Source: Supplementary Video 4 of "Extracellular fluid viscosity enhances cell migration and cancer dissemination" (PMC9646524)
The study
The authors change the viscosity of the culture medium, using methylcellulose as the usual thickener, and test how cultured human cells, mainly MDA-MB-231 breast cancer cells, behave on flat surfaces, in narrow channels, in spheroids and in animals.

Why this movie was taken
It is part of the work on RhoA activity in cells inside confining channels. The cells express GFP-AHD (green), the anillin homology domain fused to GFP, which binds GTP-bound RhoA and serves as a live reporter of where active RhoA is. Top panel: medium of 0.77 cP (ordinary culture medium, close to water). Bottom panel: medium of 8 cP. The channels are collagen-I-coated PDMS microchannels, run horizontally in the frame, and have no applied flow or chemical gradient. Time-lapse confocal microscopy; 15 frames, clock in h:m:s from 00:00:00 to 01:45:00 (about 7.5 min apart if evenly spaced). Scale bar 20 µm.

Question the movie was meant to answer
Where in the cell is the active RhoA reporter found as cells move in a channel, and do its distribution, the cell shape and the movement differ between the two viscosities?

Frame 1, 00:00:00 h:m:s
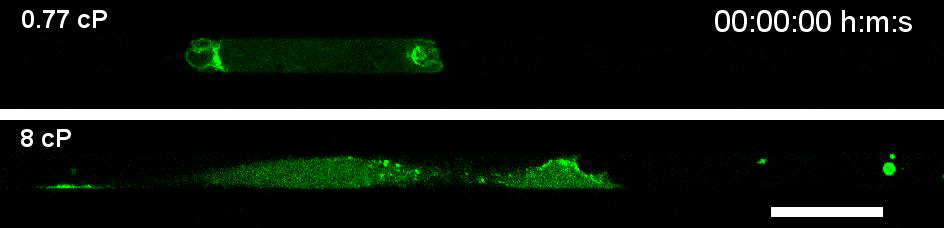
Each cell is squeezed into a collagen-coated channel that leaves it little choice but to move along one axis, driven by the balance between actin-based protrusion and actomyosin contraction. RhoA, when GTP-bound, promotes both myosin II contractility (through ROCK) and formin-driven actin assembly. GFP-AHD binds active RhoA, so local enrichment at the cortex suggests where that signal is high, while the diffuse pool is largely unbound reporter. The experiment asks whether a roughly tenfold rise in extracellular viscosity changes where RhoA is active, and with it the cell's shape and migration.

At 0.77 cP, the cell fills the channel as a plug about 45 µm long. Reporter is concentrated at both ends, outlining rounded, bleb-like protrusions, with an intense band at the base of one, while the cell body is dim and even. Contractile signalling therefore appears high at both poles, and a single frame cannot say which leads.

At 8 cP, the cell material is spindle-shaped and drawn out over about 100 µm, with thin tapering regions, a strip along one wall and a ragged, sheet-like end. Reporter is mostly cytoplasmic, with scattered puncta and modest enrichment at that end's edge. The dim bridge probably joins one stretched cell, but two neighbours remain possible.

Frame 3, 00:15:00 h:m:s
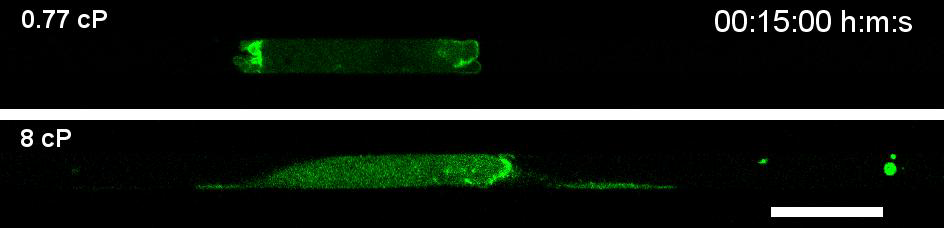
Both cells are now moving in the same direction along their channels, which settles which pole of each leads.

At 0.77 cP, the cell moves only about 1 µm at first, then shifts 6–7 µm as a plug of nearly constant length. The blebs first crumple at both ends while reporter gathers into intense bands. The larger step then comes as the front band disperses into a thin-rimmed bleb with a small patch, while the rear band strengthens. This fits a bleb cycle in which RhoA-driven contraction retracts old blebs and pressure inflates new ones. A temporary rear-over-front imbalance in contraction probably helps carry the cell forward.

At 8 cP, the bulky body advances about 20 µm at its front while the thin leading tip gains about 10 µm, so the body is catching up with its own protrusion. The front sheet narrows to a strip along the wall, and a thin bridge still joins it to the body, supporting one stretched cell. The long tail fades to a very faint trace along the same wall with only a short stub left bright, so thinning or loss of focus is likelier than full retraction. A new reporter arc caps the blunt front of the body, suggesting local RhoA activation, perhaps to pull the body forward, although membrane folding could contribute.

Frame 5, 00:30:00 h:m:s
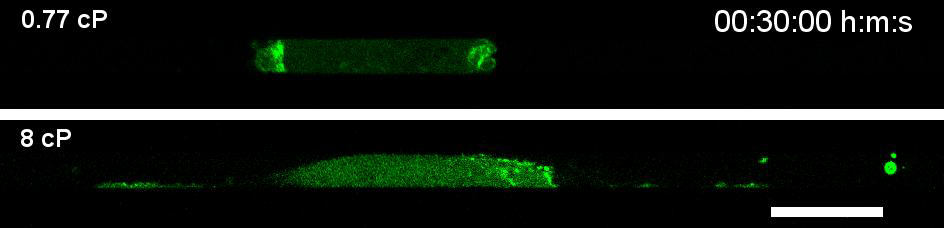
At 8 cP, the cell stretches out ahead while its body slows. Patchy signal along the wall reaches about 16 µm farther forward, probably a very thin protrusion. Behind the body a small spiky sheet appears, then flattens to a wall-hugging strip about 18 µm farther back than the bright stub at 15 min. It lies where a faint tail trace persisted, so it may be renewed spreading from a tail that stayed attached, or that tail returning to focus; it does not show a reversal of direction. The body's front advances about 8 µm, then stalls. Its reporter arc breaks into round puncta, perhaps small blebs or vesicles, before a narrower band forms at the blunt front, suggesting brief, local RhoA activation rather than a stable pole.

At 0.77 cP, the cell creeps forward 3–4 µm, mostly in the first half, at nearly constant length. The front band, nearly lost at 15 min, re-forms at the base of the blebs, and the advance slows as it does. The rear band persists throughout and moves up with the cell. Contractile signalling is therefore steady at the rear, while the front regains it.

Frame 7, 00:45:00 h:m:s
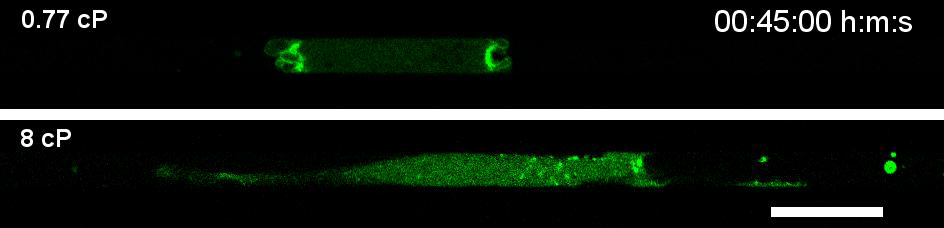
At 8 cP, the cell commits to net forward movement again: its body front advances about 11 µm by 37:30 and another 5 µm or so by 45 min, ending the earlier stall. The thin leading protrusion gains only about 7 µm, so the body is catching up with it. Behind, the wall-hugging tail draws in by roughly 17 µm and bunches into a compact bright clump, then thins into a strand reaching about 5 µm back, consistent with release or pulling in of the rear, then re-spreading. The front reporter band disappears during the fastest advance, leaving signal along one wall, and a new patch forms as the body slows. RhoA activity at this front thus appears intermittent, perhaps braking or contracting after each advance.

At 0.77 cP, the plug moves about 2.5 µm, then its front stalls. The rear band persists, while the front band becomes a cup at the base of two blebs, consistent with sustained bipolar contractile signalling.

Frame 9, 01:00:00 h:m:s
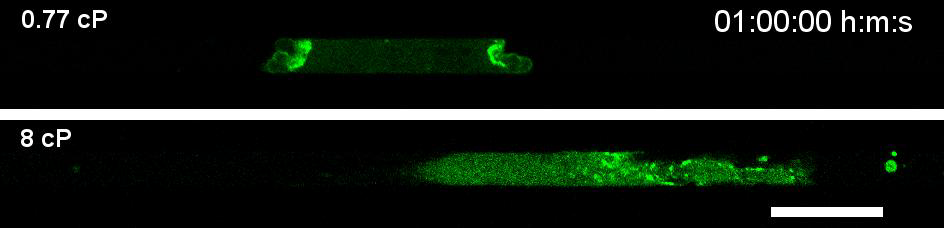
At 8 cP, the cell pushes forward in two steps, front first and rear following. By 52:30 its blunt body front has drawn back about 9 µm, while the wall-hugging lamella ahead widens into a lobe reaching about 5 µm farther, joined by a thin, punctate neck. By 60 min this front material extends another 20 µm, filling in to the earlier tip of the leading strip, while the body refills the neck and its tapered rear moves up about 11 µm. The long tail is largely gone from view, probably retracted, though dimming is possible. This suggests adhesive, protrusion-led movement followed by contraction. Reporter patches concentrate at the body's shoulder and neck rather than the leading edge, perhaps marking local contraction, though folded membrane or vesicles could contribute.

At 0.77 cP, the body barely moves. A large rear bleb swells and then breaks into smaller lobes, and a front bleb extends about 3 µm. Reporter bands persist at both bleb bases, so sustained bipolar RhoA activity yields blebbing with little net translocation.

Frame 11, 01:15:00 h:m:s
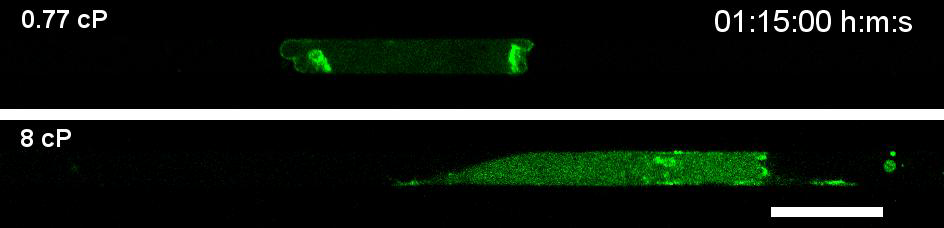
At 8 cP, the cell turns its earlier protrusion into body movement: the full-width front advances about 14 µm by 67:30 and another 10 µm by 75 min, filling the neck and front lobe. The leading strip gains about 8 µm, then stalls while thinning against the wall, so the body is catching up. Cytoplasm is probably flowing into space already secured by adhesive protrusion. The rear first follows by about 8 µm, then ends in a thin wall-bound tail, either stretched from a lingering adhesion or newly back in focus. Reporter arcs reappear at the blunt front, again suggesting transient RhoA activation. The shoulder cluster travels forward inside the body, so it is better read as internal membrane or vesicles than cortical contraction.

At 0.77 cP, rear blebs collapse into the reporter band before new ones swell. Both bands creep forward 3–4 µm, but the front tip stays put as the body moves into the front bleb, consistent with sustained bipolar RhoA activity.

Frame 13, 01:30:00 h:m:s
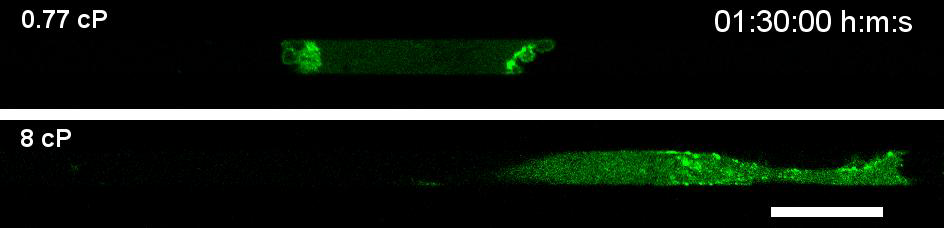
At 8 cP, the cell starts another protrusion-led step. By 82:30 the reporter arcs at the blunt front are gone and cytoplasm has filled the wall-hugging strip, turning the front into a wedge with little gain at its tip. By 90 min that tip pushes about 10 µm farther and fans out nearly across the channel, leaving a thin neck behind it. The tapered rear follows by about 6 µm, then only about 3 µm, so the cell lengthens as the front spreads. The tail dwindles to a faint remnant, probably releasing or left behind. Losing the arcs as the front spreads fits relaxed local RhoA activity permitting actin-driven spreading. Granular reporter persists inside the body and along the neck. The bright spot on the new edge sits where a stationary particle was, so it need not mark RhoA.

At 0.77 cP, the front bleb chain extends nearly 4 µm, but the body does not follow, and the rear band shifts back about 2 µm. Rear blebs extend, then retract. The rear reporter brightens at 82:30 without any advance while the front band stays strong, so contraction at both poles yields blebbing without net movement here.

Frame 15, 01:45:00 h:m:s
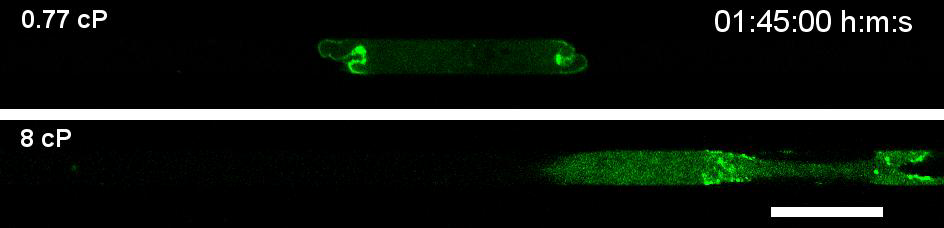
At 0.77 cP, the cell resumes real translocation: both bases of the blebs move forward 3–4 µm by 97:30 and another 5 µm by 105 min, with body length nearly constant. One large rear bleb swells, then trails along one wall as the reporter band contracts into tight folds. At the front, the band fades to a compact patch behind thin-rimmed blebs, losing about half its excess signal, while the rear band stays about as strong. Weaker contraction at the front, rather than a stronger rear, may therefore be tipping the balance forward, as it may have in the early step at 15 min, though folded membrane could brighten either band.

At 8 cP, the cell spreads its front across the channel and sends arms along both walls, one reaching the edge of the field by 105 min, leaving a concave edge between them. This fits protrusion guided by wall adhesion. The rear advances about 7 µm and the tail remnant is gone, while the neck stretches and dims, so the body lags behind the protrusion. Reporter returns along the arms' inner edges, suggesting local RhoA activation or folded membrane, without the compact polar bands of the other cell.

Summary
Confined cells move by balancing protrusion, adhesion and actomyosin contraction; active RhoA promotes that contraction and formin-driven actin assembly. At 0.77 cP, the cell stays a nearly constant-length plug throughout. GFP-AHD concentrates at the bases of blebs at both ends, consistent with contraction pressurising the cell and with blebs swelling and collapsing repeatedly. The rear band never disappears, but the front band nearly disperses at 15 min and fades again by 105 min, during the two largest advances. Both bleb bases advance about 25 µm in 105 min, with early progress, little net movement around 60 and 90 min, and renewed translocation by 105 min.

At 8 cP, the cell changes length and advances in steps. The body moves up behind a wall-hugging protrusion (15 min), which then extends as a very thin strip (30). The body catches up again (37:30–45), and a front lobe extends (60) and fills into a full-width front (75). The front then spreads again (90) and sends arms along both walls (105). The tapered rear advances about 60 µm overall, while the thin tail fades and reappears before it is lost. Cortical reporter appears intermittently, suggesting that contraction alternates with adhesive spreading.

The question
Partly answered. At 0.77 cP, reporter forms bands at both poles, constant at the rear and variable at the front, with a dim body, blebs and slow plug-like movement; 10–14% of the cell's area exceeds twice its median signal. In other confined cells, a separate RhoA sensor also reads highest at blebs at both ends (PMC12404997). At 8 cP, reporter is mainly diffuse (1–5% of area above twice the median), with internal granules and transient arcs or patches at the body front (15, 30, 75), neck (60, 105) and inner edges of the arms (105), but no lasting rear band. The cell is elongated, tapered and protrusive, moving roughly twice as far. The contrast is clear for these two cells. However, one cell per condition, folded membrane, focus, and expression or display differences prevent claims about viscosity as the cause or total RhoA activity.

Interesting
First, the 0.77 cP cell advances most when its front reporter is weakest. Across the 14 intervals, front signal at the end of each falls as the step grows (rank correlation about −0.7 to −0.8), while rear signal shows no relation. Front contraction may act as a brake that is lifted when a new bleb opens; alternatively, moving may itself disperse the front band, since the signal before a step does not predict it. Moderately confident about the pattern in this cell, low about the cause. Test in more cells with myosin and membrane markers, and light-controlled RhoA at one pole.

Second, at 8 cP the arcs at the blunt front vanish as the front becomes a wedge (82:30) and fans out (90). Local RhoA may alternate with Rac/Arp2/3-driven spreading; in MDA-MB-231 cells elsewhere, RhoA binds mainly the formin DIA at the front and ROCK at the rear, with RhoA–Rac1 oscillations proposed to drive front protrusion and retraction (PMC7380942). The front arcs may thus mark formin activation as well as contraction. Low to moderate confidence, from few cycles. Test by faster imaging of RhoA and Rac sensors with a membrane reference, plus ROCK, formin or Arp2/3 inhibition.

Third, reporter clusters sit where the body meets the stretched neck (60, 105), yet the cluster travels forward inside the body (75). They could mark contraction around a bulky nucleus, or vesicles and folded membrane; low confidence. Test with nuclear, myosin and endosome markers and an AHD mutant unable to bind RhoA.

